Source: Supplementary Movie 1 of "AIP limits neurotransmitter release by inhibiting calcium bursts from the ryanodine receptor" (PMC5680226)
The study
The authors study AIPR-1, the worm counterpart of the human AIP protein, at the neuromuscular junction. They compare synaptic currents, calcium signals and behaviour in wild-type worms and in worms with mutations in aipr-1, the ryanodine receptor gene ryr-1, the calcium channel gene unc-2, or combinations of these.

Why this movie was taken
It is the wild-type reference in a set of six thrashing movies, one per genotype. A single young adult hermaphrodite was placed on an unseeded agar plate, covered with about 60 µl of M9 buffer and left for 1 min before filming. Single grey-scale stereomicroscope view, no fluorescent marker. A motorised stage automatically kept the worm near the centre of the view, so the background can shift when the stage moves. The assay was recorded at 15 frames per second for 1 min; this file has 150 frames, and which part of the recording it covers is not stated. No clock or scale bar is given. The authors count one thrash as one head bend toward one side of the body axis.

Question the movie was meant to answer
How does a wild-type worm move in liquid, and how often does it thrash?

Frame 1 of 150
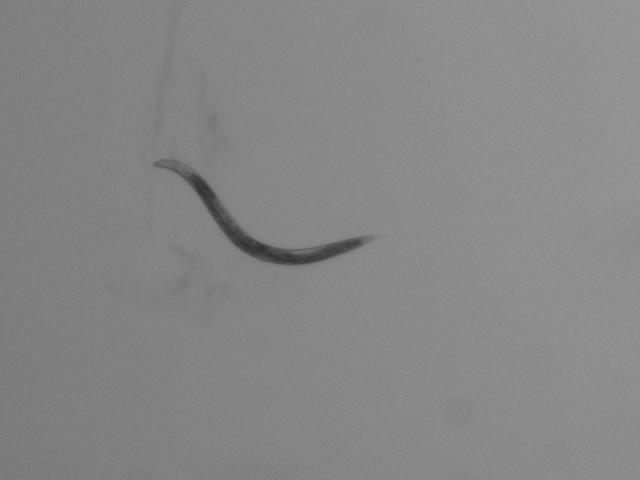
This wild-type worm swims by contracting body-wall muscle on one side while relaxing the other. In C. elegans, cholinergic motor neurons excite muscle along one side and, through GABAergic neurons, inhibit the opposing muscle; stretch feedback helps pass each bend from head to tail. A worm lying on its side therefore bends dorsoventrally, and in liquid, with little resistance, it alternates large C-shaped bends, typically at one to two cycles per second.

Each contraction depends on transmitter release at the neuromuscular junction. Calcium entering through UNC-2 triggers vesicle fusion, and calcium released from internal stores through RYR-1 can add to it. The study asks how AIPR-1 bears on this release; this animal sets the normal thrashing rate, a whole-body readout that cannot by itself separate synaptic from muscle or circuit effects.

Here the worm holds one broad bend through the middle and rear body, with a weaker opposite curve behind the head, so muscle is probably more active on the concave side of each. The translucent, blunter end, probably the pharynx region, marks the head; dark intestine fills the trunk, and the tail tapers to a fine point. A single posture cannot show whether the bend is growing, reversing or travelling.

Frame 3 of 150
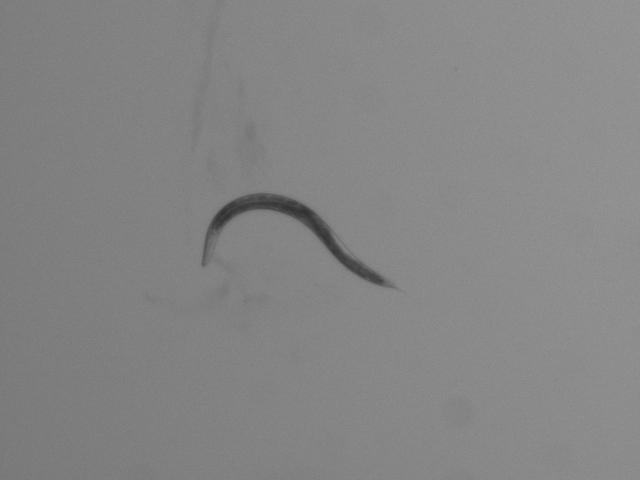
The worm is driving a new bend from head to tail, the wave direction of forward swimming. The weak curve behind the head has deepened and spread into a broad arch over the front half and midbody, while the older, opposite bend has been pushed rearward and has flattened near the tail. By now the head itself is fairly straight and the strongest curvature lies behind it, so the bend is travelling, not just growing in place. This settles the direction the first posture left open.

Muscle on the newly concave side is probably shortening along the trunk while its former antagonist relaxes. In other work, B-type cholinergic motor neurons drive forward waves, with stretch feedback recruiting each segment after the one ahead. The flattening tail could also be partly passive, dragged by the fluid.

The change took two frames, about 0.13 s if the file keeps 15 frames per second. The head has swung toward one side, but a full alternation is not yet visible, so no rate can be given.

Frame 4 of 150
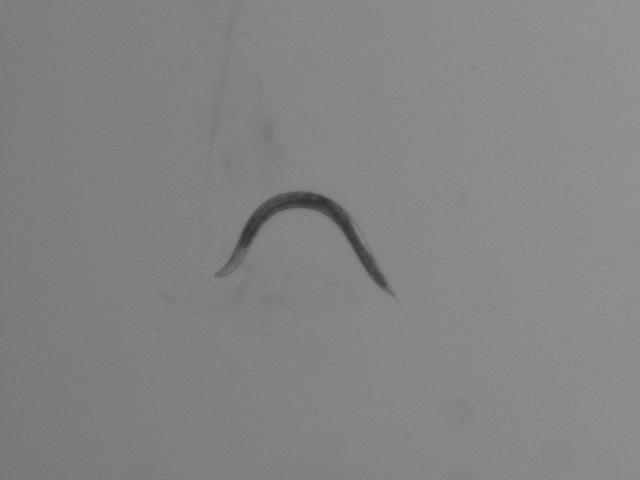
The worm is starting the next half-cycle at its head while the previous bend is still travelling down the trunk. The head, nearly straight a frame ago, now curls the opposite way at its tip, and the peak of the arch has moved back to midbody and become more rounded. The old counter-bend near the tail has almost vanished, and the rear has swung in to form the far limb of the arch.

Muscle must therefore be in different phases along the body: the head is probably recruiting the side that was recently stretched, while midbody muscle on the other side stays shortened. In other work, head motor neurons such as SMD and RMD, together with local stretch feedback, help switch the head between sides. Fluid drag could contribute to the tip's curl, but does not readily explain the rearward-moving arch.

This took one frame, about 0.07 s at 15 frames per second. The head's reversal has only begun, so a thrash rate still cannot be read.

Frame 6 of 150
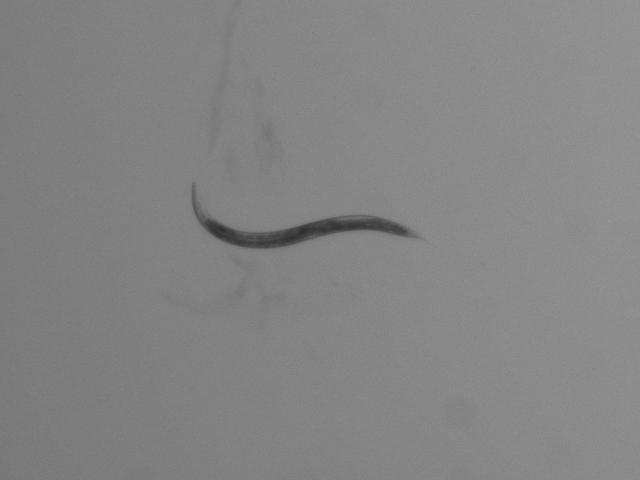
The worm has carried its head across the body axis into a strong bend on the other side, one thrash by the authors' count, though the bend may still be growing. The reversal that began at the head tip first curved the whole pharynx region, then spread back through the front half of the trunk. Meanwhile the older arch slid into the rear half and flattened, leaving the body S-shaped with its inflection near midbody.

Front-half muscle on the previously stretched side has probably taken over while its opponent relaxes, as the rear still finishes the preceding half-cycle. Such a quick switch, about 0.13 s at 15 frames per second, probably needs prompt acetylcholine release onto one side and GABA release onto the other; in other work, worms lacking GABA signalling undulate more slowly. The rear's flattening could reflect fading muscle drive, fluid forces, or both. One head reversal gives a count, not yet a reliable rate.

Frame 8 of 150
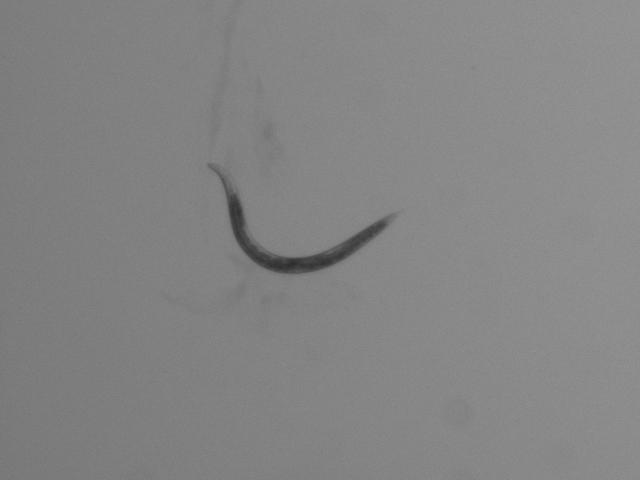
The worm has sent the new bend down its trunk and is already switching its head back, so one half-cycle follows the last almost without pause. The bend deepened as it travelled from the front half to midbody, turning the S into a broad C. The old opposite arch in the rear flattened until the tail end was nearly straight. Meanwhile the pharynx region straightened, and its tip then curled outward, against the main bend.

Midbody muscle on the concave side is probably near peak shortening, while head muscle on the opposite side is being recruited. The same sequence on both sides suggests that excitation and cross-inhibition alternate effectively, though posture cannot show transmitter release directly.

The head tip began its previous reversal around four frames ago, about 0.27 s at 15 frames per second. That suggests roughly two full cycles per second, within the usual range for swimming, but one half-cycle gives only a rough estimate.

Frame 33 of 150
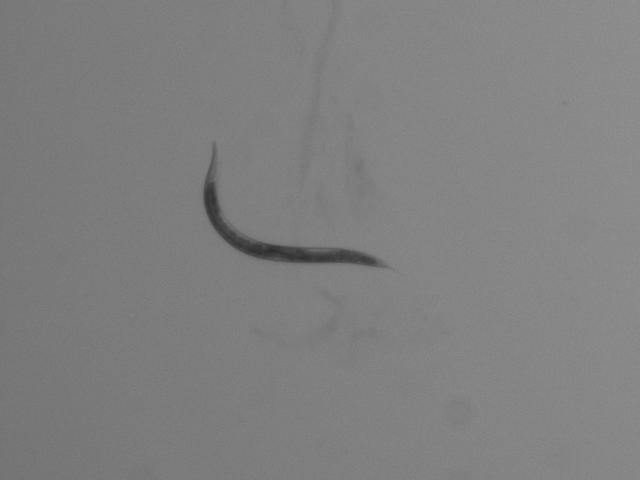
The worm is sustaining its swimming rhythm with no sign of slowing or one side failing: it still starts each bend at the head and sends it rearward. In the latest cycle, the head bent one way, reversed into a deep front-half arch, then reversed again as that arch travelled to the tail. The current broad bend lies in the front half, with only a weak remnant of the preceding arch near the tail.

Similar postures recur every six to seven frames, about 2.3 full cycles per second if the file keeps 15 frames per second, so my estimate of roughly two was slightly low. Each half-cycle takes about three frames, so the timing of dorsal and ventral drive is well matched. Depth is less even: bends to one side reach about 130°, those to the other about 90–115°, yet the worm has not turned toward the deeper side. Transmission is probably keeping pace with the rhythm generator.

Relative to marks on the plate, the worm has advanced head-first by roughly half a body length, so its waves produce modest forward thrust despite slip in the liquid.

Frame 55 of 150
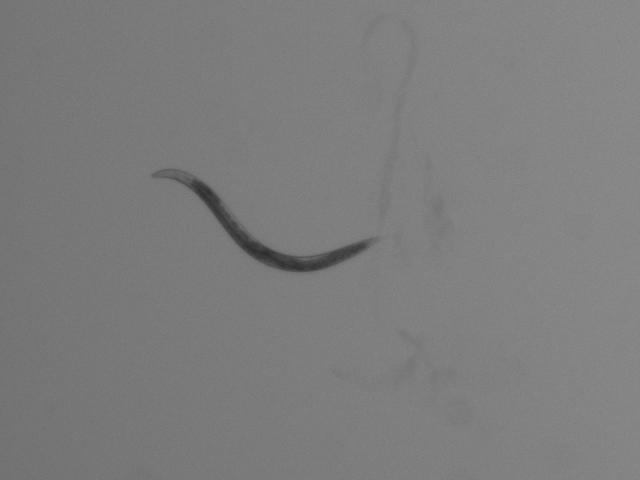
The worm keeps the same head-to-tail rhythm, and its motor circuit and muscle show no sign of fatigue over these 22 frames, about 1.5 s at 15 frames per second. A nearly matching S-shaped posture returns after about seven frames, and the bend seen at frame 33 recurs about three cycles later. The rate is therefore about 2.2 full cycles per second, a little below the preceding stretch.

The head reverses every three to four frames. One side's bends are now clearly the deeper, reaching roughly 135–160° in each cycle against 95–120° on the other. Because this repeats cycle after cycle, it is more likely uneven dorsal and ventral drive than coarse sampling of the peaks. Repeated transfer of both bends along the trunk suggests that motor neurons and muscle are recovering between contractions, although muscle reserve could mask a modest change in transmitter release.

Corrected for stage movement using plate marks, the worm has advanced head-first by roughly a third of a body length, so its waves still produce modest thrust.

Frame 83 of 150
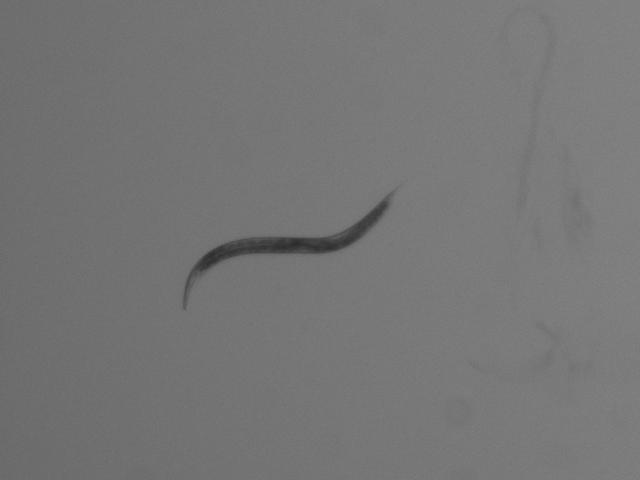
The worm's motor circuit is still producing the same steady swimming gait: over the 28 frames since frame 55 (about 1.9 s at 15 frames per second), it has not paused, reversed or weakened. The S-shape of seven frames ago has almost returned, so the rate remains about 2.2 full cycles per second. Counting a head bend to each side gives a little over four per second.

Each bend takes about four frames to pass from behind the head to near the tail, over half of the seven-frame cycle. That speed implies a wave slightly longer than the body, so the worm passes through near-C shapes. In other work, worms swimming in thin fluid likewise use a wave longer than the body, whereas crawling waves are shorter (PMC4277086).

Bends to one side are again the deeper, and each lasts about a frame longer than those to the other side. The swimming axis has meanwhile rotated about 40° toward that side, so the worm is probably beginning to steer. It has advanced about 0.4 body length, and both bends still travel tailward, so drive remains well coordinated.

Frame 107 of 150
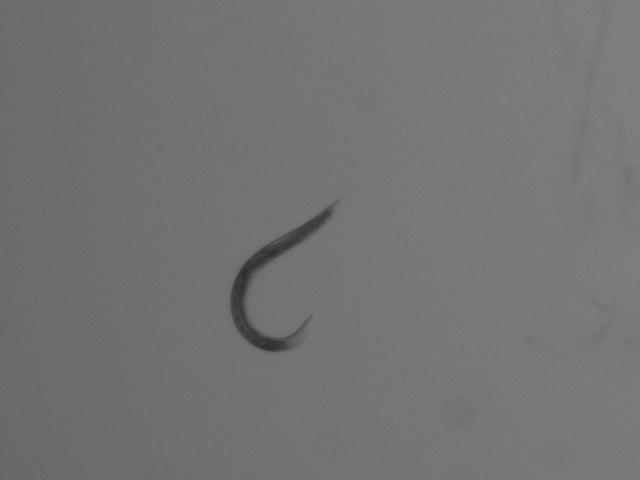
The worm's motor circuit keeps driving forward waves, but its rhythm has slowed to about 1.8 full cycles per second over these 24 frames (about 1.6 s at 15 frames per second) as it turns. Cycles now take about eight frames. The extra time goes mainly into the half-cycle on one side, which lengthens to four to five frames, while the other stays near three to four.

That side is the one already bending more deeply: three times in succession it has folded the body past 200° (frames 93, 101 and 107), while the opposite bend has shrunk from about 125° to under 80°. In matching phases, the body axis has rotated roughly 50–60° toward the deeper side since frame 83, so the worm is probably steering as it swims. In other work, proprioceptive head motor neurons such as SMDD control head steering, and their loss makes worms circle (PMC6010301). Here the bias runs from the neck through midbody. Unequal dorsal and ventral drive is likelier than failing transmission, as the shallow bends still travel tailward. Advance remains about a third of a body length.

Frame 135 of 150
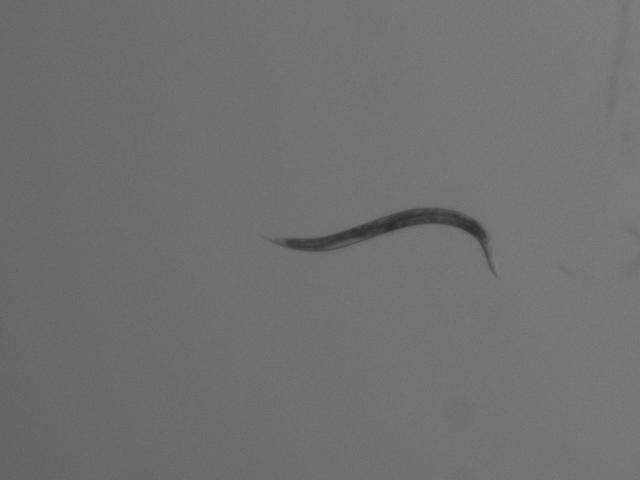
Just after frame 107 the worm made a tight turn: the front half kept folding until total bending neared 250° and the head reached its own rear flank, closing the body into a loop for about two frames. The head then swung out and swimming resumed. No reversal preceded it; the bend began at the head and travelled tailward, so an ordinary swimming bend on the already deeper side was probably deepened and prolonged. In crawling worms, coils likewise combine the body wave with a pulse of head curvature (PMC5030097). Muscle on the concave side was clearly not weak.

The two cycles around the loop took about nine frames each, 1.6–1.7 per second. From about frame 120, bends reach about 125° on both sides and cycles take six to seven frames, 2.2–2.3 per second. The body turned about 50° through the loop and about 80° over the whole interval, toward the deeper side. A temporary steering bias, now eased, fits better than a fixed weakness of one side's muscle or synapses.

The worm hardly advanced while coiled, then moved about a third of a body length along its new heading, so neuromuscular drive shows no clear decline.

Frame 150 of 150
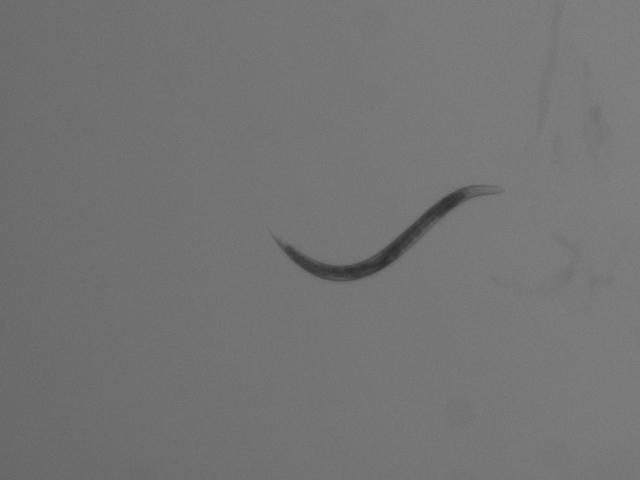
The worm's rhythm slows briefly again as the same side makes another deep, prolonged bend, and the head then begins the next alternation. First an arch of about 125° on the other side passed rearward while the head switched sides. The head then folded back toward the tail, with total bending about 230°, stayed curled for about two frames without reaching the body, and only then swung out. That half-cycle took about six frames (0.4 s at 15 frames per second) instead of the usual three to four; the bend now occupies the rear half while the head begins the next one.

Muscle on the concave side was probably driven longer, delaying the head's switch. This closely resembles the looped turn after frame 107, only slightly shallower, so it supports a recurring modulation of the rhythm; weak transmission would not readily explain a deeper bend. About two cycles took 16 frames, 1.9 per second, or nearly four thrashes. Advance was about a quarter of a body length, much the same speed as before, and the axis turned roughly another 20–25° toward the deeper side. The head's rapid swing outward argues against fatigue, though the file ends before recovery can be followed, and this cannot isolate the synapse's contribution.

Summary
A swimming worm alternates body-wall muscle contraction between its two sides. In other work, cholinergic neurons excite one side, GABAergic neurons relax the other, and stretch feedback helps pass each bend rearward. Here the worm started its bends at the head and sent them tailward throughout, as in forward swimming. Between frames 1 and 8 (about 0.5 s at 15 frames per second), its head switched sides and the bends passed through S and C shapes. It held about 2.2 cycles per second to about frame 86 (nearly 6 s). One side, already somewhat the deeper, then folded the body past 200° in successive cycles. This peaked just after frame 107 (about 7 s), when the head curled round to the rear flank and closed a loop; cycles there slowed to about 1.7 per second and the body turned toward that side. Bends evened out and the rate recovered to about 2.3 per second from frames 120 to 140. Near the end the same side made another deep bend lasting about 0.4 s. The worm finished facing roughly opposite to its start. Muscle drive showed no sustained loss, so transmission probably kept pace with the rhythm, though posture shows neither release nor calcium.

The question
This movie answers how this worm moves clearly, and how often it thrashes partly. The worm swims by alternating bends that travel from head to tail (frames 1–8), and keeps doing so to frame 150. Body curvature gives 13 cycles from frames 4 to 94, or 2.2 per second, then seven by frame 149, or 1.9 per second, because cycles with a deep turn take longer. Counting each side's head bend gives about 4.1 thrashes per second, or roughly 250 per minute if sustained. That depends on 15 frames per second holding. One worm over about 10 s cannot set a wild-type mean or show what AIPR-1 does.

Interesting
First, the worm turned by about 200° overall, some 145° of it between frames 83 and 135, while its waves still ran tailward. Turning was fastest in cycles where the trunk's average bend was most one-sided, from neck through midbody. This fits steering by a temporary dorsal–ventral bias. I am confident of the turn, less of its cause. Calcium imaging of motor neurons and both muscle sides in freely swimming worms could test it.

Second, the body curled deeply on the same side in frames 107–110, head meeting rear flank, and again in frames 146–149. Neither followed a reversal. In crawling worms, such coils combine the body wave with a head-curvature pulse (PMC5030097), and SAA, RIV and SMB are turning-associated neurons (PMC10617738). I am confident of both events, not of their trigger. Faster filming of many worms with these neurons silenced would show whether they produce the curls.

Third, the slowing was limited to cycles with deep bends: about 8–9 frames per cycle from frames 86 to 120 and in the last cycle, but 6–7 between. Much of the added time went into the deep-side half-cycle. Fatigue therefore fits poorly; confidence is moderate, with few cycles. Tracking body curvature through the full minute would show whether rate always falls with bend depth, and whether thrash counts should separate turns from straight swimming.

